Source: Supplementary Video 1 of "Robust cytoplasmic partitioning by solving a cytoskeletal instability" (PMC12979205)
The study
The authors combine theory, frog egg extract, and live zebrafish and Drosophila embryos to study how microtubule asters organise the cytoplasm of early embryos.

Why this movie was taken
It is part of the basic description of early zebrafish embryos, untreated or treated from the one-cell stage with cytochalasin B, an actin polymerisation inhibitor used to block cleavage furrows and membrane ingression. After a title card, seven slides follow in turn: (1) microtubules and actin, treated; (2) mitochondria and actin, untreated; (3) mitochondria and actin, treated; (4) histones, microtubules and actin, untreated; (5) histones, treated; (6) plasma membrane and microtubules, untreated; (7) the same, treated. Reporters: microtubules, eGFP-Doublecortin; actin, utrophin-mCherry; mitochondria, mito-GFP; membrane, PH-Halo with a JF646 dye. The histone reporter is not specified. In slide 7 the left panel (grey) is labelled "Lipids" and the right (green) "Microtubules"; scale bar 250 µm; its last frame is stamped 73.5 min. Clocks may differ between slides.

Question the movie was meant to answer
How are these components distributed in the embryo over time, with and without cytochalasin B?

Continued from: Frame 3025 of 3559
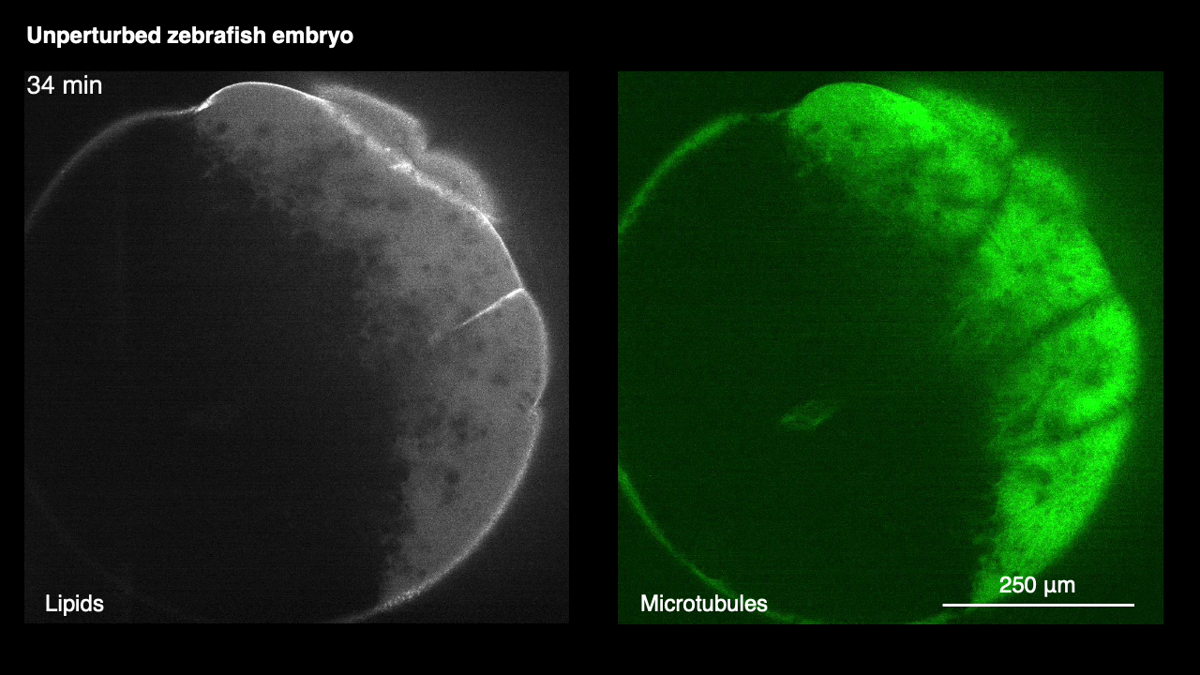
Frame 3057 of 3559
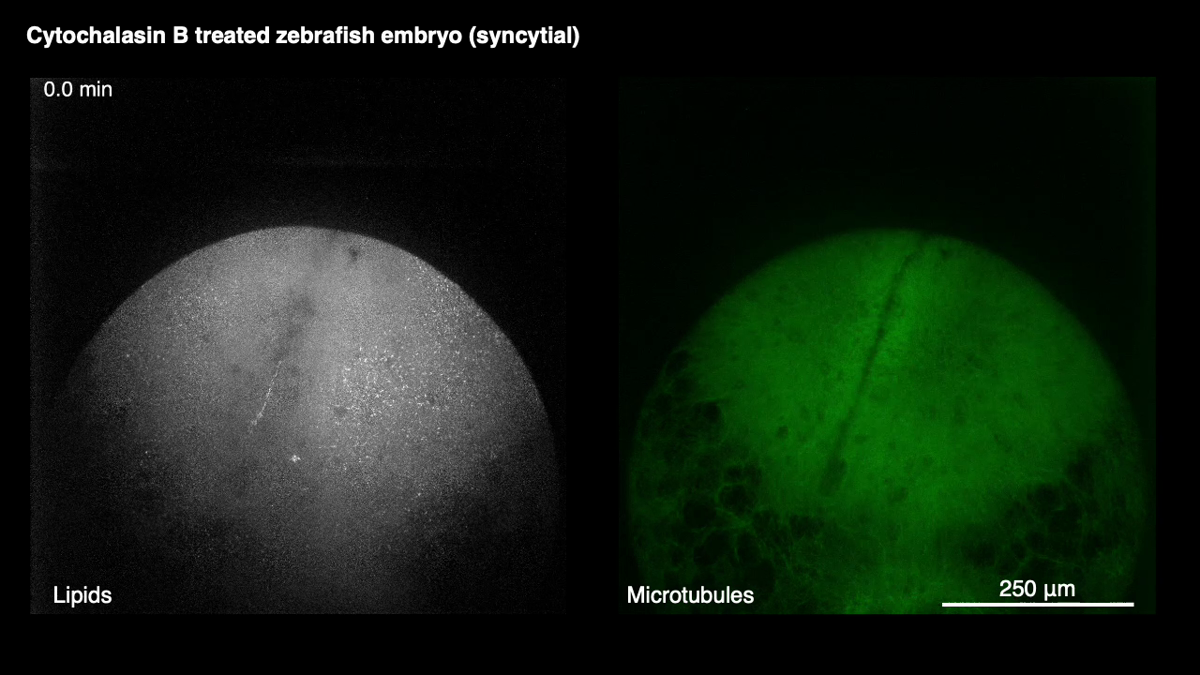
This treated embryo, a new one with its clock at 0 min, has already split its cytoplasm into two microtubule territories. It is probably well into the interphase that follows its first mitosis, since Doublecortin fills the whole blastodisc and no spindle, spindle pole or growing aster front is visible. A narrow Doublecortin-poor seam runs about 350 µm from the blastodisc edge toward the yolk and then stops, so the cytoplasm may still join around its inner end. Doublecortin is denser along both flanks than in the territory interiors, with fine fibres pointing toward the seam, as expected where two asters meet.

PH-Halo marks only a thin thread about 90 µm long on part of the seam, not a continuous wall. This could be a shallow membrane fold or membrane delivered to a stalled furrow. Nearer the edge, a patch is dim for both reporters, so a groove or excluding granules may contribute there. Scattered PH-Halo puncta could be vesicles or surface membrane clusters.

Toward the yolk, Doublecortin forms a mesh around rounded bodies, probably yolk granules. The starting frame cannot show whether the seam preceded the thread.

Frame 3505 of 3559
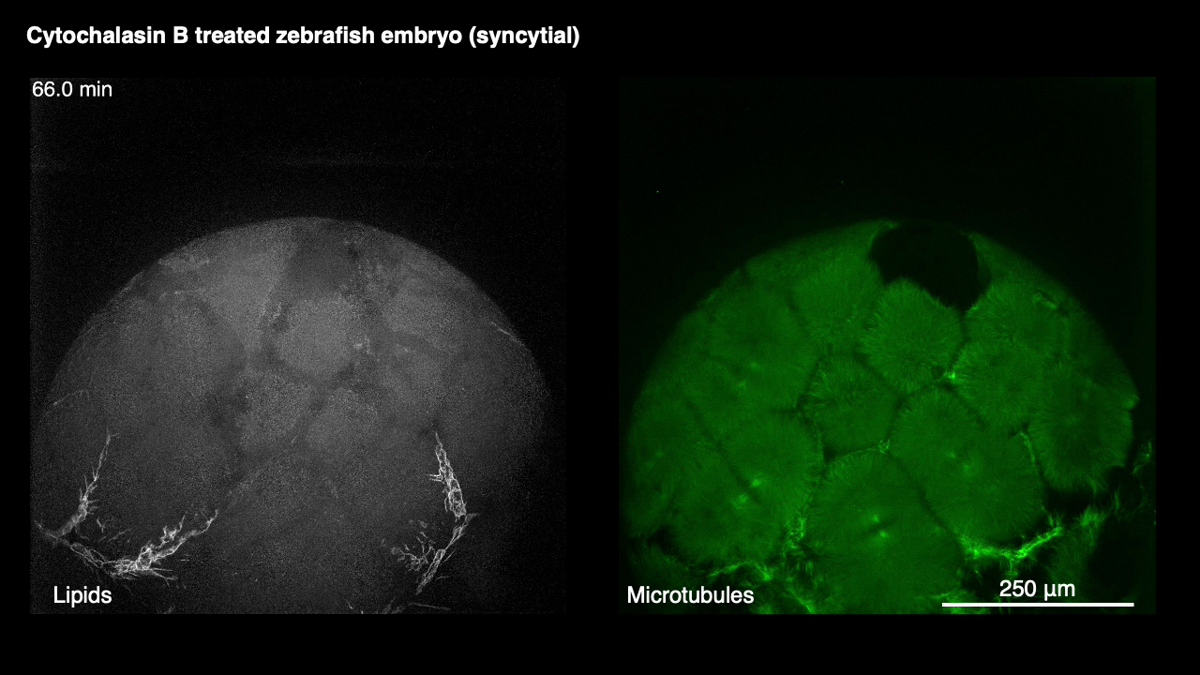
The treated embryo keeps subdividing its cytoplasm with microtubules while its membrane stays mostly at the yolk margin. Spindles appear at 4.5–6, 24–27, 43.5 and 57–58.5 min, and after each mitosis asters meet again: two territories at 0 min become about five by 33 min and roughly a dozen by 66 min in view. At every mitosis the interiors lose microtubules while Doublecortin bands brighten along the older boundaries, then fade as asters regrow. Treated boundaries therefore do not simply dissolve each cycle.

PH-Halo does not build the early thread into a wall. By 9–13.5 min it gathers at the thread's yolk end, and at 27–28.5 min, around anaphase, beaded threads line much of the older boundaries but fade by about 33 min. New Doublecortin-poor seams that open from 28.5 min within the left and lower territories carry no PH-Halo line. Branched aggregates and partial marginal walls then grow near the yolk, probably membrane delivered to stalled furrows, while most central seams are PH-poor at 55.5–66 min, perhaps because reporter-excluding granules or shallow grooves occupy them.

A Doublecortin-free pocket opens near the cap at about 10 min and then pulses, smaller and filled with rounded bodies in each mitosis, larger and darker in interphase. It probably holds yolk granules or vesicles that asters help to exclude.

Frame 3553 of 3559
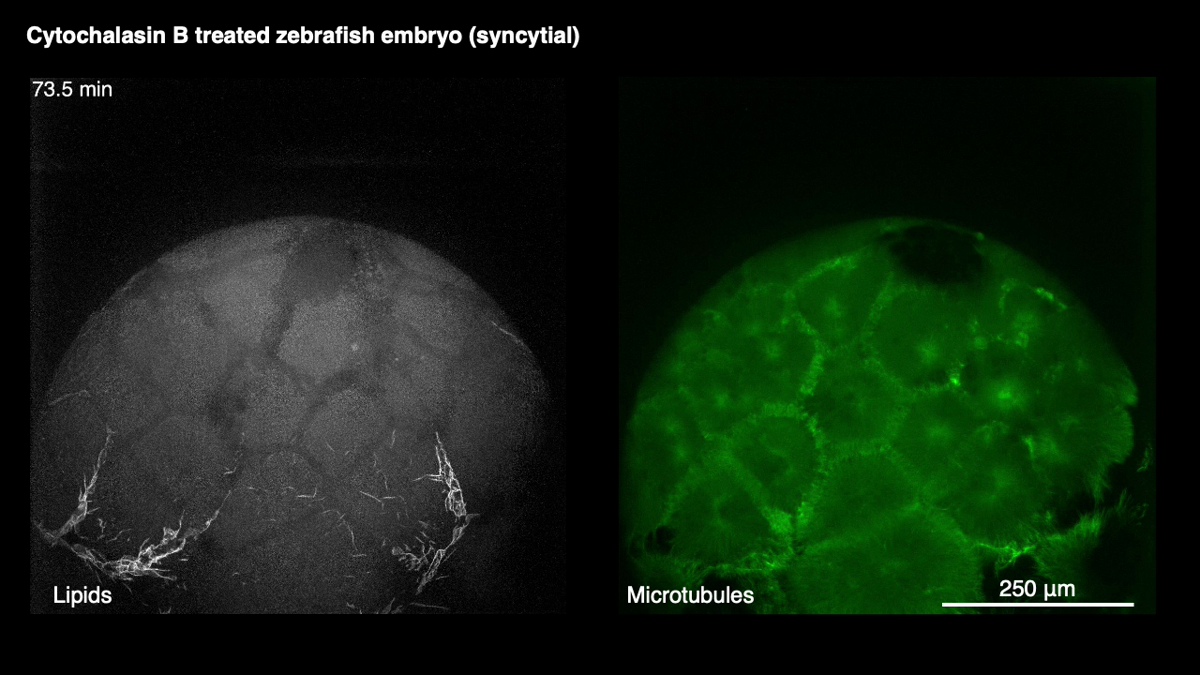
The treated embryo enters another mitosis, and its microtubule asters collapse from the inside out. At 66–69 min Doublecortin fibres fill the territories and the dark seams narrow as the fringes close up. From 70.5 min an upper-right territory dims inside, followed by left-hand ones at 72 min; by 73.5 min many hold bright central patches, probably forming spindles, inside a pale cytoplasm. The lower central cytoplasm stays fibrous, so entry is staggered, probably as mitotic kinase activity rises earlier in some regions.

The outermost microtubules survive longest, turning Doublecortin-poor seams into Doublecortin-rich rims as in the earlier mitoses. At this finer scale the centre-outward loss can be followed within single territories, and the rims may help neighbours stay apart as asters vanish.

PH-Halo's marginal aggregates barely change, while short, disconnected threads appear in the lower cytoplasm from 70.5 min, probably membrane folds or vesicle clusters. They form no closed walls, so most territories remain partitioned without continuous membrane. The Doublecortin-free pocket shrinks again, keeping its rhythm with mitosis.

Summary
The early embryo divides its cytoplasm with microtubule asters, and membrane follows. After mitosis, asters grow until neighbours meet at a microtubule-poor seam; organelles sort on either side, probably by transport along the asters. In the untreated membrane slide, the seam ran almost to the yolk at 0 min, the cortex dipped by 2 min, and membrane reached about 85 µm inward by 14 min. Another untreated embryo had four cells by 35 min and spindles in all four by 46 min; in both its cleavages the seam was there before furrow actin.

Treated embryos kept cycling in a largely shared cytoplasm. Spindles doubled from two to about sixteen every 16–18 min, and microtubule territories went from four (26 min) to about 30 (76 min). Mitochondria formed two domains (8–14 min), four (30 min) and about a dozen (68 min), with seams blurring between cycles. Histone-rich centres reached about fifteen by 73.5 min. In every treated mitosis with microtubules shown, asters faded inside the territories while Doublecortin-rich bands stayed along the older boundaries, probably as mitotic kinase activity rose.

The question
The movie answers this partly. The distributions are clear: microtubules fill aster territories, mitochondria and cytoplasmic histones are depleted at seams, and actin and membrane line furrows in untreated embryos but form broken clumps or marginal aggregates in treated ones. "Before" ingression is best shown at frame 2513, where a deep seam has no visible infolding, around frame 3025, and in the first treated slide at 18, 36 and 54 min, where new seams precede cortical gaps by about 2 min. "Without" is best shown at frames 3505–3553, where most territories lack continuous membrane. Mitochondria (697–1745) sort without deep furrows, but their seams sharpen after marginal notches reopen, so they do not show "before" under drug. Histones (2033–2505) sort too, with no membrane marker.

Limits remain: grooves and residual actin persisted under drug, nuclei were never clearly resolved, each condition appears as single examples, and no slide perturbs microtubules, so their causal role is inferred.

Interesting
First, Doublecortin-poor seams become Doublecortin-rich bands in each treated mitosis (about 12, 32, 50 and 66 min in the first slide; about 10, 28, 44 and 61 min in the last). They withdraw outward like the furrow microtubule array of normal zebrafish cleavage (PMC2686166), so part of that array may form without a completed furrow. They might keep neighbours apart during mitosis. The pattern is clear, its function a guess; severing bands with a laser and watching whether mitochondria or spindles mix would test it.

Second, the treated cortex indents about every 16 min: marginal notches are shallow at 40–42 and 56–58 min and deep at 46–50 and 62–66 min, reopening a few minutes before mitochondrial seams sharpen. Residual actomyosin may still respond to asters or the cell-cycle clock. The rhythm is measured, its cause uncertain; adding a myosin or Rho inhibitor, with microtubule and membrane markers, would separate groove from aster effects.

Third, PH-Halo briefly lines older boundaries as beaded threads at 27–28.5 min, then collects in branched aggregates near the yolk while central seams stay PH-poor. Membrane may still be delivered to stalled furrows but fail to stay or spread. The location is clear, the cause uncertain; electron microscopy, pulse-labelled surface membrane and blocked exocytosis would distinguish folds, vesicles and lipid clusters.

